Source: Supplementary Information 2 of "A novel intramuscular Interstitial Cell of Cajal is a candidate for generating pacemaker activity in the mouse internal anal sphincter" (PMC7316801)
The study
The authors image calcium in intramuscular interstitial cells of Cajal (ICC-IM), which are spindle-shaped cells lying within the circular muscle, in opened, flat-pinned sphincter tissue from mice. They ask how these cells' activity relates to the electrical slow waves of this muscle.

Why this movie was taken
It appears to be the basic description of spontaneous activity in the distal sphincter, with no test drug indicated in the frames. The file has no descriptive caption, so this is inferred from the text and labels. Kit-Cre-GCaMP6f mice express the calcium sensor GCaMP6f in ICC (greyscale, brighter when calcium rises). Tissue was kept at 37 °C; all experiments had atropine (1 µM) present to rule out cholinergic nerve effects. Single panel, spinning-disk confocal, 20x lens, acquired at 30 frames per second; the printed clock runs from 0.00 to 29.94 s. Scale bar 30 µm. Asterisks labelled "Type-I" (green) and "Type-II" (yellow) are the authors' names for cells they compare.

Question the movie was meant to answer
Where and when does calcium change within individual cells, and how does activity compare between cells in the same field?

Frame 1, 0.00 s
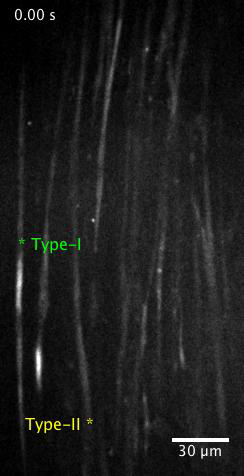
The intramuscular interstitial cells of Cajal (ICC-IM) are thin, spindle-shaped cells lying parallel among the circular muscle fibres, which carry no sensor and so stay dark. Work on ICC in gut muscles gives the usual scheme: the endoplasmic reticulum releases calcium, which opens Ano1 chloride channels in the membrane. The resulting inward current depolarises the cell and, through gap junctions, the muscle. Voltage-gated calcium entry can then spread and synchronise the activity as slow waves, which support sphincter tone. Whether calcium rises locally or along the whole cell therefore matters: a local release suggests independent sites, while a cell-wide rise shared by neighbours suggests electrical coordination. The movie can compare these patterns in spontaneously active tissue, with cholinergic input blocked by atropine.

At this instant calcium is high in only parts of two cells. The Type-I cell is bright over roughly 30 µm while the rest of its length is dim, and its neighbour has a similar bright segment of about 25 µm. The Type-II cell is dim and fairly even along its length, as are most others, so it is probably between events. One frame cannot show whether the bright segments are brief releases, passing waves or sustained elevations; how long they last and whether they move will decide.

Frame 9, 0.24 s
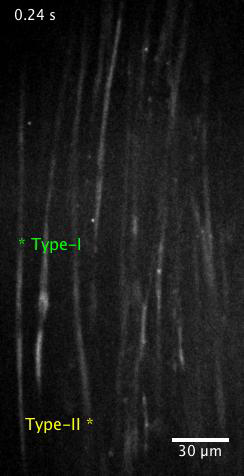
Calcium is falling in the two active segments within a fraction of a second, so these were brief local releases, not sustained elevations. In the Type-I cell the bright segment fades where it stands, most of the loss coming in the first 0.12 s, and the rest of the cell does not light up in turn. Reuptake by the endoplasmic reticulum, extrusion across the membrane and diffusion along the thin process probably all contribute.

The neighbour behaves differently: its bright segment dims more slowly and slides as a whole about 11 µm toward a swelling, probably the cell body, clearing behind as it advances. That is a small travelling wave of about 50 µm/s. The swelling then brightens some 15 µm ahead of the wave's edge, with the stretch between still dim. The swelling therefore more likely holds a separate site firing on its own, although a spread too faint to see cannot be excluded.

A short segment of another cell, deeper in the field, also brightens, while the Type-II cell barely changes. The cells are therefore not firing together here, which favours independent release sites over a shared electrical event.

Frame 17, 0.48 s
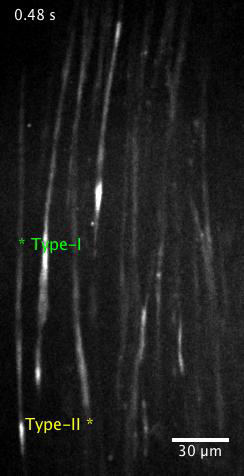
Calcium is now travelling along the Type-I cell's neighbour. Its peak leaves the swelling and moves about 25 µm into the opposite process in 0.24 s, roughly 100 µm/s, while the swelling dims behind it. This favours regenerative release at first, with calcium from one site triggering the next, because diffusion alone would spread and weaken. The farther part of that process lights almost all at once, which hints at something faster than a creeping wave. The wave in the tip ended at the dim stretch before the swelling, so it need not have started this event. The tip itself fires again, so that region recovered within about half a second.

The Type-I cell starts a new event near one end, first a spot and then a segment of 15–20 µm. Another cell abruptly lights up at two places some 85 µm apart, with the stretch between only slightly brighter, so one cell may hold several release sites. The deeper cell's segment peaks and fades in between.

The Type-II cell differs, brightening faintly along much of its length; this could be the start of a cell-wide rise, but it is still small.

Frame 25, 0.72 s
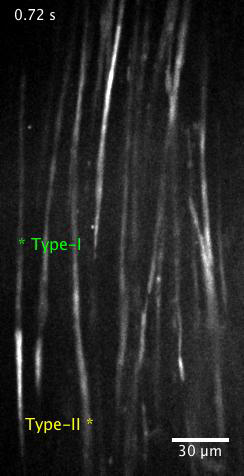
The Type-II cell now raises calcium along its whole visible length, over 200 µm, so the faint rise noted earlier was the start of a cell-wide event. It peaks near 0.60 s, strongest at a slight swelling, and is already declining by 0.72 s. Several cells across the field brighten along much of their length over the same interval, some slightly later. This weakens my earlier reading that cells fire only independently. Membrane depolarisation shared through gap junctions, opening voltage-gated calcium channels, is a likely cause, but no voltage is recorded here.

The cell that began with two sites lights up along the 85 µm between them within about 0.1 s, several times faster than the local waves travel, so it has probably joined the shared rise. The neighbour's swelling and opposite process brighten and fade in the same period. Its tip event travels inward and dies on its own.

The Type-I cell keeps its local pattern. Release that began near one end travels inward at about 70 µm/s, while two patches farther along light up ahead of it near 0.60 s. They merge, leaving about 40 µm bright with a sharp inner edge. The rest of the cell stays dim while its neighbours fire along their length.

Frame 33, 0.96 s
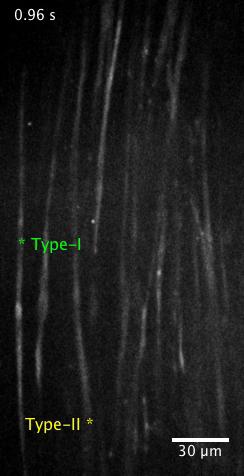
The cell-wide calcium event is now ending. The Type-II cell dims along its whole visible length with no moving edge, and several cells that rose with it decline over the same 0.24 s. A shared decline fits a common depolarisation ending and voltage-gated entry stopping while pumps clear the calcium, though fast clearance in each cell alone would look similar. The cell that had lit at two sites also fades along its length, leaving no separate site active.

The Type-I cell remains local. Its bright segment halves by about 0.84 s and has nearly cleared by 0.96 s. From about 0.81 s a new event starts some 7 µm beyond the former inner edge and moves on into a swelling, probably the cell body, at about 60 µm/s. The inward order suggests that release jumped a short, dim stretch after a pause, but a separate site could also have fired. It sets out while the shared rise is fading, so a common depolarisation does not seem to be what carries it.

The cells also slide along their long axis. Tissue landmarks had shifted as the shared event rose; over this interval they move back by 2–3.5 µm, nearly to where they started. A contraction and relaxation tied to the event would do this, although the pull could come from muscle outside the field.

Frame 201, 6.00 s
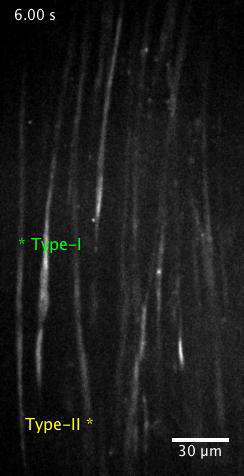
The ICC-IM are repeating the shared calcium rise about every 0.94 s, close to the 60 or so slow waves per minute reported for mouse sphincter (PMC10844222), though no voltage is recorded here. In each cycle the Type-II cell rises along its whole visible length almost at once; the latest rise peaks near 5.25 s and is dim again by 5.64 s. The tissue shifts by a few micrometres at the same rhythm, as expected if the muscle contracts with each cycle.

The neighbour of the Type-I cell holds two rhythms. Its swelling and opposite process fire once per shared cycle, the swelling about 0.2 s before the Type-II cell, and the opposite process is bright again now. Its tip fires every 0.64 s, each wave running inward and dying at the dim stretch before the swelling. Near 4.95 s tip and swelling start together, yet at 5.60 s the tip leads by 0.2 s, so the tip probably does not drive the swelling.

The Type-I cell keeps its local pattern but not its earlier order: release starts midway along one process near 5.2 s and spreads both ways, while other patches light up from the swelling into the opposite process.

A third cell makes a local spot, then brightens along its whole length, then makes another spot, so one cell can show both patterns.

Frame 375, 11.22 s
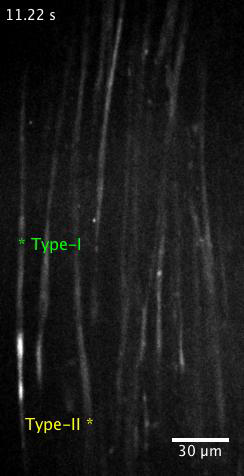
The ICC-IM are still cycling in much the same way eleven seconds in, with no sign of rundown. The Type-II cell brightens first in a short stretch toward one end, from about 10.6 s, then in a second stretch near the other end, and is bright along its length by 10.80–10.86 s and dim again by 11.22 s. Early starts more than 100 µm apart suggest excitable spots answering a common drive rather than one wave sweeping the cell. A third cell, after a local spot, rises with it, while cells about 70 µm across the muscle peak roughly 0.12 s later. That lag suggests the signal passes from cell to cell, probably as depolarisation through gap junctions.

The neighbour of the Type-I cell makes its two rhythms plain. Since 6.00 s its tip has fired eight times, about 0.64 s apart, and its swelling only five times, about 0.95 s apart. The delay from a tip wave to the next swelling event wanders from under 0.1 to 0.5 s, so tip-then-swelling sequences are largely coincidence. The dim stretch may block release from crossing, or the tip may belong to another, overlapping cell.

The Type-I cell shows weak patches near 10.98 s, then two strong segments about 25 µm apart after the shared rise has faded. Earlier its release came before or during that rise, so its timing is only loosely tied to its neighbours.

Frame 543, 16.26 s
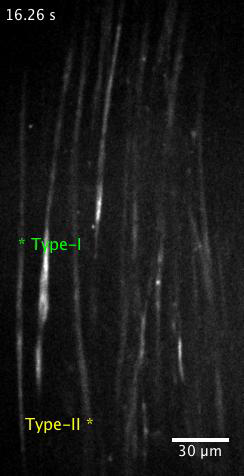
The ICC-IM network is holding the same rhythm sixteen seconds in. The Type-II cell is still dim at 15.30 s, brightens along its length by 15.42 s, peaks near 15.54 s and is nearly dim by 15.90 s. Cells across the muscle again peak about 0.12 s later, which supports cell-to-cell spread.

The third cell now shows how its two patterns may connect. Local release moves about 25 µm along it at some 75 µm/s from 15.15 s, and then the rest of the cell lights with the Type-II cell. A second local event, just after that rise, fades without spreading. In the Type-I cell's neighbour the order of firing reverses from one cycle to the next: the swelling leads the tip at 15.14 s, while the tip leads at 15.98 s, as expected of two unlinked rhythms. The swelling keeps time with the shared rise and precedes it both times.

The Type-I cell shows why its local waves stop. One wave spreads both ways from a site in one process at 15.26 s, and another sets out toward it from the far side of the swelling, each at about 68 µm/s. They meet near the swelling by about 15.6 s and both end there, as they should if each leaves a briefly exhausted stretch behind it. Both began before the Type-II cell rose, so the shared rise did not start them.

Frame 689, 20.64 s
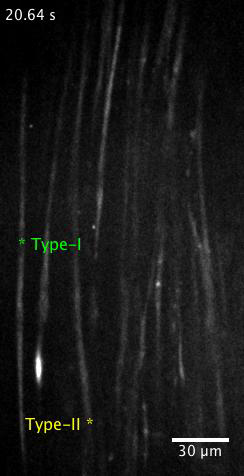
The ICC-IM still keep the same rhythm after twenty seconds, but the Type-I cell now shows how far its local release can travel. From 19.59 s a bright segment runs about 43 µm along one process in 0.7 s, roughly 60 µm/s, with calcium falling behind it; on its arrival near 20.30 s the next 15 µm or so lights up together. It keeps its course and pace while the Type-II cell brightens along its length (dim at 20.04 s, peak near 20.22 s, nearly dim by 20.52 s). Release passing from site to site inside the cell would explain this, and the shared rise neither speeds nor stops it.

The neighbour's swelling starts at 19.95 s, about 0.15 s before the Type-II cell, and has led it in every cycle since 16.26 s. The third cell also fires locally near 19.9 s, but in some cycles, as at 17.3 and 19.2 s, that site lights with its shared rise instead of before it. Its precedence is therefore less reliable, and the swelling may simply lie nearer to where the rise starts. Cells farther across peak about 0.15 s after the Type-II cell. The neighbour's tip refires at 20.57 s on its own faster rhythm.

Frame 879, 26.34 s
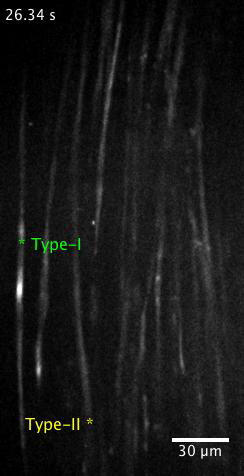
The ICC-IM network is still pacing itself without rundown, and the Type-II cell again shows that its cell-wide rise can begin in short stretches. One of about 12 µm and another of about 6 µm, some 130 µm apart, are bright by 25.74 s; the whole visible length is bright by 25.86 s, and calcium is nearly cleared by 26.22 s. Two such distant starts make a single local trigger less likely than a common depolarisation that these stretches answer first. Cells farther across the muscle peak at about 26.10 s, again fitting cell-to-cell spread.

The Type-I cell's neighbour fires in its swelling from 25.60 s, ahead of the Type-II cell as before, and its tip fires about 0.1 s later on its separate rhythm.

The Type-I cell starts partway along one process near 25.73 s, and release spreads both ways: outward at about 60 µm/s, and inward, quickly at first and then slowly, to the edge of the swelling by 26.14 s. A second site beyond the swelling fires at 26.01 s, as the shared rise is fading, and also spreads both ways, its inner front covering about 17 µm at 60 µm/s toward the first wave. Neither front is seen to pass the other. Start points and directions are therefore not fixed in this cell.

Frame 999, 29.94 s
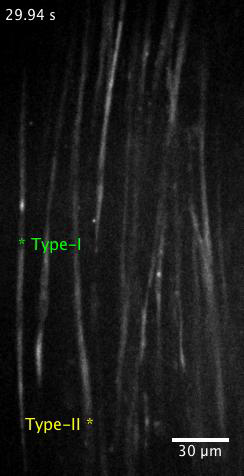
The ICC-IM finish the recording still cycling, with local release and a shared rise overlapping. The Type-II cell is dim at 29.46 s, brightens along its visible length from 29.58 s, peaks near 29.64–29.70 s and is mostly dim by 29.94 s; cells farther across peak near 29.82 s, again consistent with cell-to-cell spread. The third cell fires a local spot at 29.28–29.34 s. About 0.25 s later more than 80 µm of the same cell lights within about 0.07 s, far too fast for the creeping local waves and so probably electrical.

The Type-I cell first sends release outward: its swelling fades after 28.98 s and separate spots in one process light up in turn until about 29.2 s. The far end then starts a separate event at 29.27 s that runs the opposite way, inward, covering about 33 µm at 60 µm/s by 29.77 s. It passes straight through the Type-II rise without hurrying, while most of the cell stays dim, and the opposite process fires only afterwards. A shared rise therefore does not reliably trigger or reset this cell.

Its neighbour's tip fires at 29.00 and 29.61 s. In between, the shared-rhythm part starts in the opposite process at 29.38 s and spreads about 20 µm back into the swelling, so even there the leading site can shift.

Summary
ICC-IM probably combine two calcium sources. The endoplasmic reticulum releases calcium locally, which is known in other ICC to open Ano1 channels and depolarise the cell. Voltage-gated entry, with the depolarisation shared through gap junctions, could then lift calcium along whole cells.

The Type-I cell shows the local pattern: patches and waves that creep at about 55–70 µm/s, in either direction, from shifting start points. The Type-II cell brightens along its visible length almost at once and clears within about half a second, 32 times in 30 s, one rise every 0.94 s (about 64 per minute) without a missed cycle. Cells about 70 µm across the muscle fire at the same rhythm, peaking about 0.07 s later at first and up to about 0.2 s later toward the end. The Type-I cell's neighbour shows both patterns: its swelling and opposite process join every shared rise, the swelling about 0.2 s ahead of the Type-II cell, while its tip fires 46 times, every 0.65 s, with no fixed relation to the rest. The tissue shifts by 2–3.5 µm at the shared rhythm, as if contracting with each cycle.

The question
The movie answers the descriptive question clearly for the marked cells, and partly for the population and mechanism. In the Type-I cell, calcium rises in restricted, shifting places: one process at 0.00 and 0.72 s, a small spot in the opposite process at 29.94 s. The Type-II cell rises along its length almost together, best seen from 0.48 to 0.96 s and again near 5.25, 15.54 and 29.70 s. Most other cells that could be followed share that rhythm. Type-I activity tends to come just after a shared rise, but individual sites often ignore it. The rate is close to the roughly 60 slow waves per minute reported for mouse sphincter (PMC10844222). Only one cell of each type is marked, and neither voltage nor calcium-channel block is shown, so the link to slow waves remains an inference.

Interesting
1. The two patterns can occur side by side. The neighbour's tip runs at 0.65 s and its body at 0.94 s, and none of the 46 tip waves visibly crosses the dim stretch between. The third cell also mixes a local site with the shared rise. The types may be states or regions of a cell rather than fixed classes. Sure of the two rhythms, less sure that each pair is one cell, since overlapping cells could mislead. Label single cells, then block L-type channels: the shared rise should vanish, while local release may persist.

2. Type-I waves stop where they meet (15.6 s), and most places in that cell wait about a second before firing again. Local recovery, perhaps store refilling, may set which site leads and where waves end. Fairly sure of the pattern, less of the cause. Uncage IP3 at set intervals after an event, and repeat with slowed store refilling.

3. The shared rhythm stays regular although Type-I firing varies in place and timing. Coupling may average many irregular sites, or another pacemaker may drive this field. One study found that Ano1 (TMEM16A) in the sphincter's smooth muscle, not in its ICC, is needed for pacemaking (PMC10844222), so these cell-wide rises could partly follow the muscle. Sure of the regularity, unsure of the cause. Image ICC and muscle calcium together with voltage: whichever leads is the better pacemaker candidate. Then block gap junctions: averaging predicts that rhythms drift apart and grow irregular.

